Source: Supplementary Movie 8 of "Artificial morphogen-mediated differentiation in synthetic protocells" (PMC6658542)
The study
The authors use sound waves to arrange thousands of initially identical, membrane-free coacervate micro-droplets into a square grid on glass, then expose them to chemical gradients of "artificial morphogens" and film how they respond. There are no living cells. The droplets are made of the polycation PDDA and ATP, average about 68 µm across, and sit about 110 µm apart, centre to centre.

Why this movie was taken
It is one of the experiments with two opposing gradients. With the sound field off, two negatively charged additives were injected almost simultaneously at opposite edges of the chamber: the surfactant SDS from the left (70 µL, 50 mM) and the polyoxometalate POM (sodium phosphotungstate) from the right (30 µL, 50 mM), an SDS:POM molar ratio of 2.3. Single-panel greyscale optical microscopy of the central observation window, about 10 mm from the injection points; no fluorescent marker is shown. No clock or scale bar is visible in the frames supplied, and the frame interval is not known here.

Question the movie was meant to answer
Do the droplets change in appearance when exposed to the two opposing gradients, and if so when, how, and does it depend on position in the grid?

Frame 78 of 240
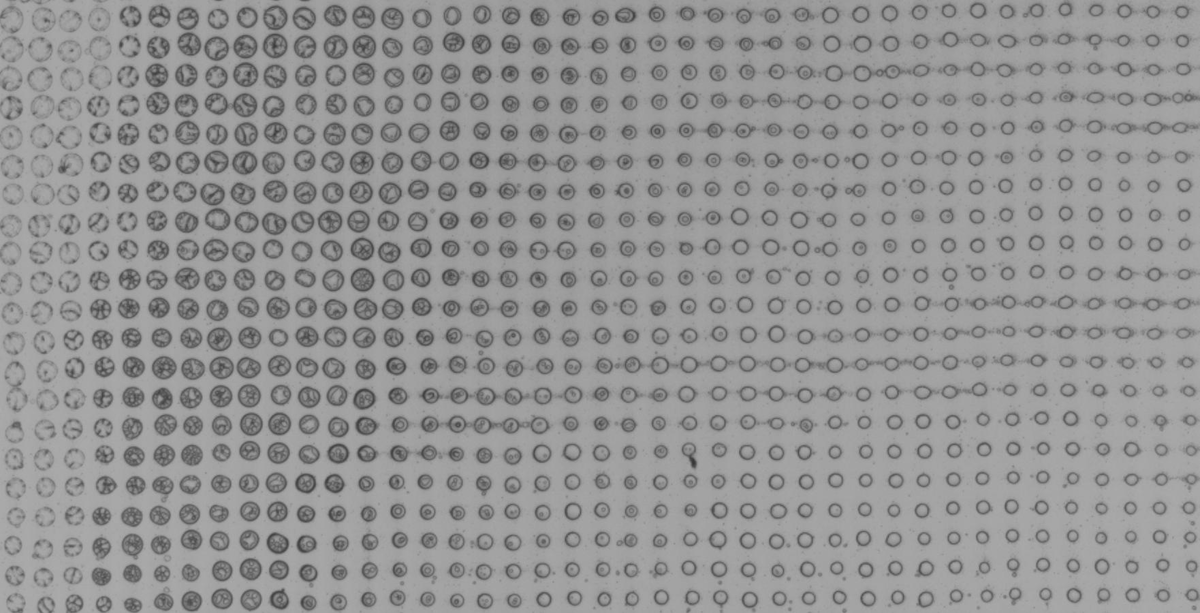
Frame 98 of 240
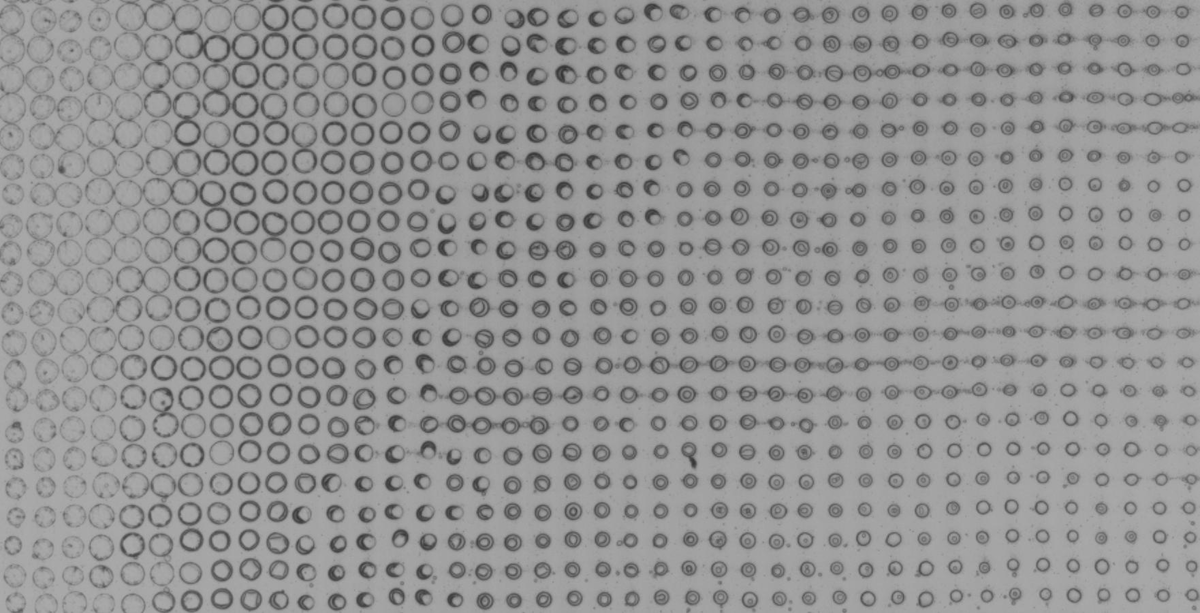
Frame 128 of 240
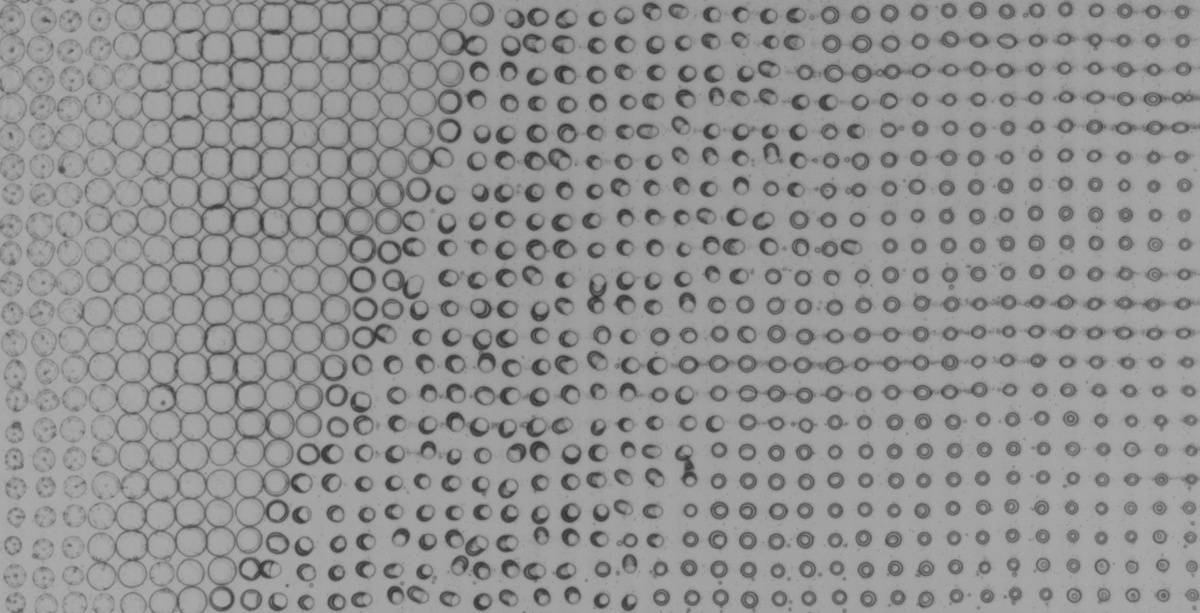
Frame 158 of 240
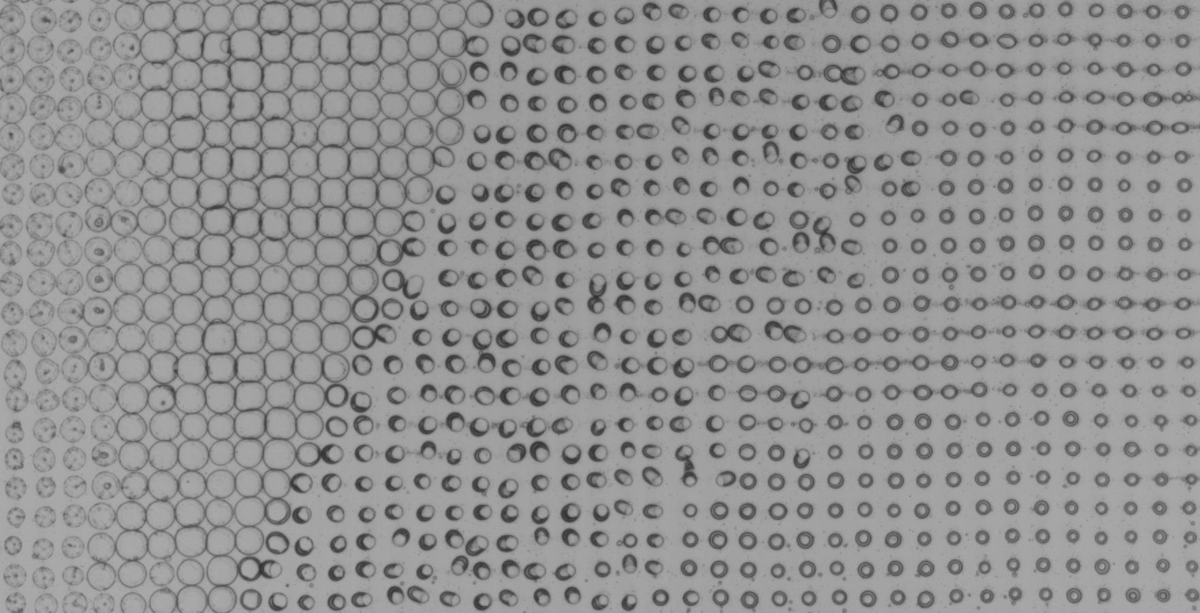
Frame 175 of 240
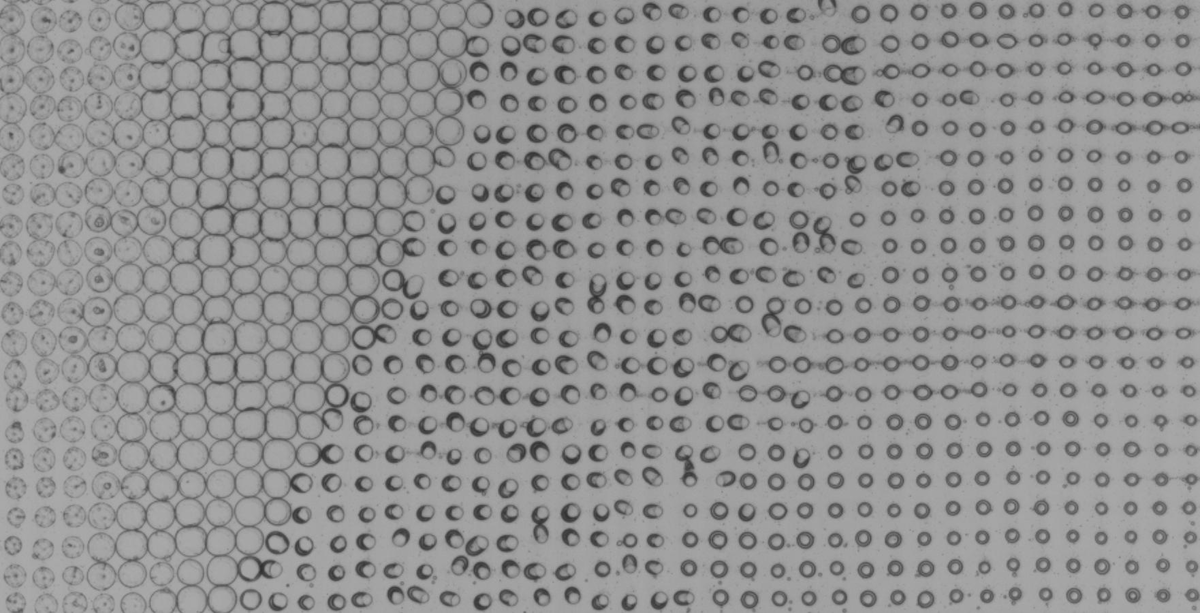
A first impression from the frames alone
Off-centre crescents drew the fate border before the swelling wave reached it. Frames: the first crescents (frames 89-96) lie along a slanted line, farther from the SDS source in upper rows than in lower ones. At frame 96 that line is within about one to three columns of the final vesicle border, and it is closer by frames 103-110. Thick, unswollen rings still separate it from the vesicles at that time. Swelling then sweeps in and nearly stops where crescents begin, with only a few rings left at the border. Inference: a droplet whose vacuole has broken through one side may no longer hold osmotic pressure, so the lobed and swollen fates could be mutually exclusive, with whichever comes first locking the other out. In that case the sharp border would record a race between two processes in each droplet, rather than a final SDS:POM concentration line. The notes put the border down to local chemistry and do not test this ordering.

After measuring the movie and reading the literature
Lopsided droplets appeared before swelling reached the border
In one movie of an artificial-droplet grid, droplets just right of the future border turned lopsided about three minutes before swelling reached that line and none of them later swelled, but in a sister movie many lopsided droplets did swell, so lopsidedness does not in general block swelling.

First, what cannot be said: nobody punctured droplets, changed osmolarity or measured SDS here, and the pictures do not show whether a lopsided droplet's wall has opened. The proposed cause is untested, and its main prediction fails in a sister movie.

The observation is real. The grid ends with large thin-walled vesicles on the SDS side and small lobed droplets beside them. Two columns right of that border, 18 of 19 droplets became lopsided at a median of frame 93.5. Swelling was then about eight columns away and reached the last swollen column at frame 137.5, about 3.5 minutes later (timing). The image was steady. Over the whole field both processes begin together near frame 95, which agrees with the paper's 'almost simultaneously'; the order is local.

In this movie the two fates stay apart: 0 of 208 lopsided droplets at columns +1 to +12 later swelled. In the first column past the border, five apparently intact rings kept growing while several crescents shrank. That favours the first reader's race, and I withdraw my earlier contrary use of those rings.

Movie 9, at a higher SDS share, is the reader's own refuting case. Of 37 droplets that passed a lopsidedness screen, 22 passed the swelling threshold, and 14 of those are clear by eye: crescents or teardrops that round up into large vesicles (unblinded). The paper's plots for that ratio agree: lobed forms near 100 s are replaced at the same places by swollen ones by about 240 s (Supp. Fig. 32), and the lobed fraction falls after its peak (Fig. 4i). Being lopsided does not in general prevent swelling.

Two further measurements favour local conditions: swelling slows over two columns of still-symmetrical droplets, and lumen size was graded across the border by frame 89. A line of dark rings also sits 0.85±0.67 columns from the border in frame 1, visible in Supp. Fig. 31 at t=0. Rings left of it are larger, though fading contrast may bias this and the row-by-row size step is not significant. Neither this line nor the crescents predict the border well once the common slant is removed, so a matching slant proves little.

The best reading is that local SDS and POM set swelling, and lobing begins sooner near the border. A lock-out restricted to this ratio remains possible. What is left as new is a small timing detail in one movie.

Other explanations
A. Race with lock-out at this ratio (about 20%). For: order; 0 of 208; intact +1 rings grow while several neighbouring crescents shrink; swelling had an extrapolated unslowed arrival at +2 near frame 115, after crescents. Against: at least 14 of 37 in Movie 9; swelling slows before the border; lumen graded beforehand. It could hold only at low SDS; untested.

B. Droplets differed at the start (about 15%, may combine). For: frames 1-14 ring radius about 8.0 px left of the border, 7.84 at +1, 7.38 at +2, 6.8 at +3; in 6 of 6 columns crossed by the border, future swollen droplets had larger rings. Against: ring contrast fades leftward, so focus or tilt may bias size; row-by-row size step is loose (detrended r 0.355, p 0.14); no separation within +1 (p 0.086); early SDS could enlarge droplets.

C. Shared slant. Explains most of the row-by-row match between crescent line and border; detrended r 0.02-0.39. It does not explain the timing.

D. Imaging artefact. Rejected for the ordering; open for the frame-1 line.

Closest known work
Nearest: PMC6658542 (source, opened). Same droplets, border and forms. It plots lobed-before-swollen at ratio 9.0 (Supp. Figs 30a, 32j,k). Left as new: the droplet-level order at the 2.3 border, about 3.5 min, and the unremarked t=0 line.
PMC6941959 (opened at passages): related Ru-POM vesicles, swelling depends on position in the POM gradient; no lobed/swollen border.
PMC10275875 (opened at passages): DNA-droplet vacuoles grow osmotically and pop at the droplet edge; same kind of breakthrough as proposed, but no gradient or alternative swollen fate.
Four searches gave nothing closer.

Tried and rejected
Whole-outline segmentation failed once vesicles touched. Ring-radius contour and multi-compartment onset contour were too noisy to place the border. My earlier point that six intact +1 rings speak against lock-out is withdrawn: one is lopsided by eye and the others kept growing. Frame-1 size in other movies: Movie 9 falls rightward (5.9 to 4.3 px), Movies 10 and 6 roughly flat; this does not settle rival B.

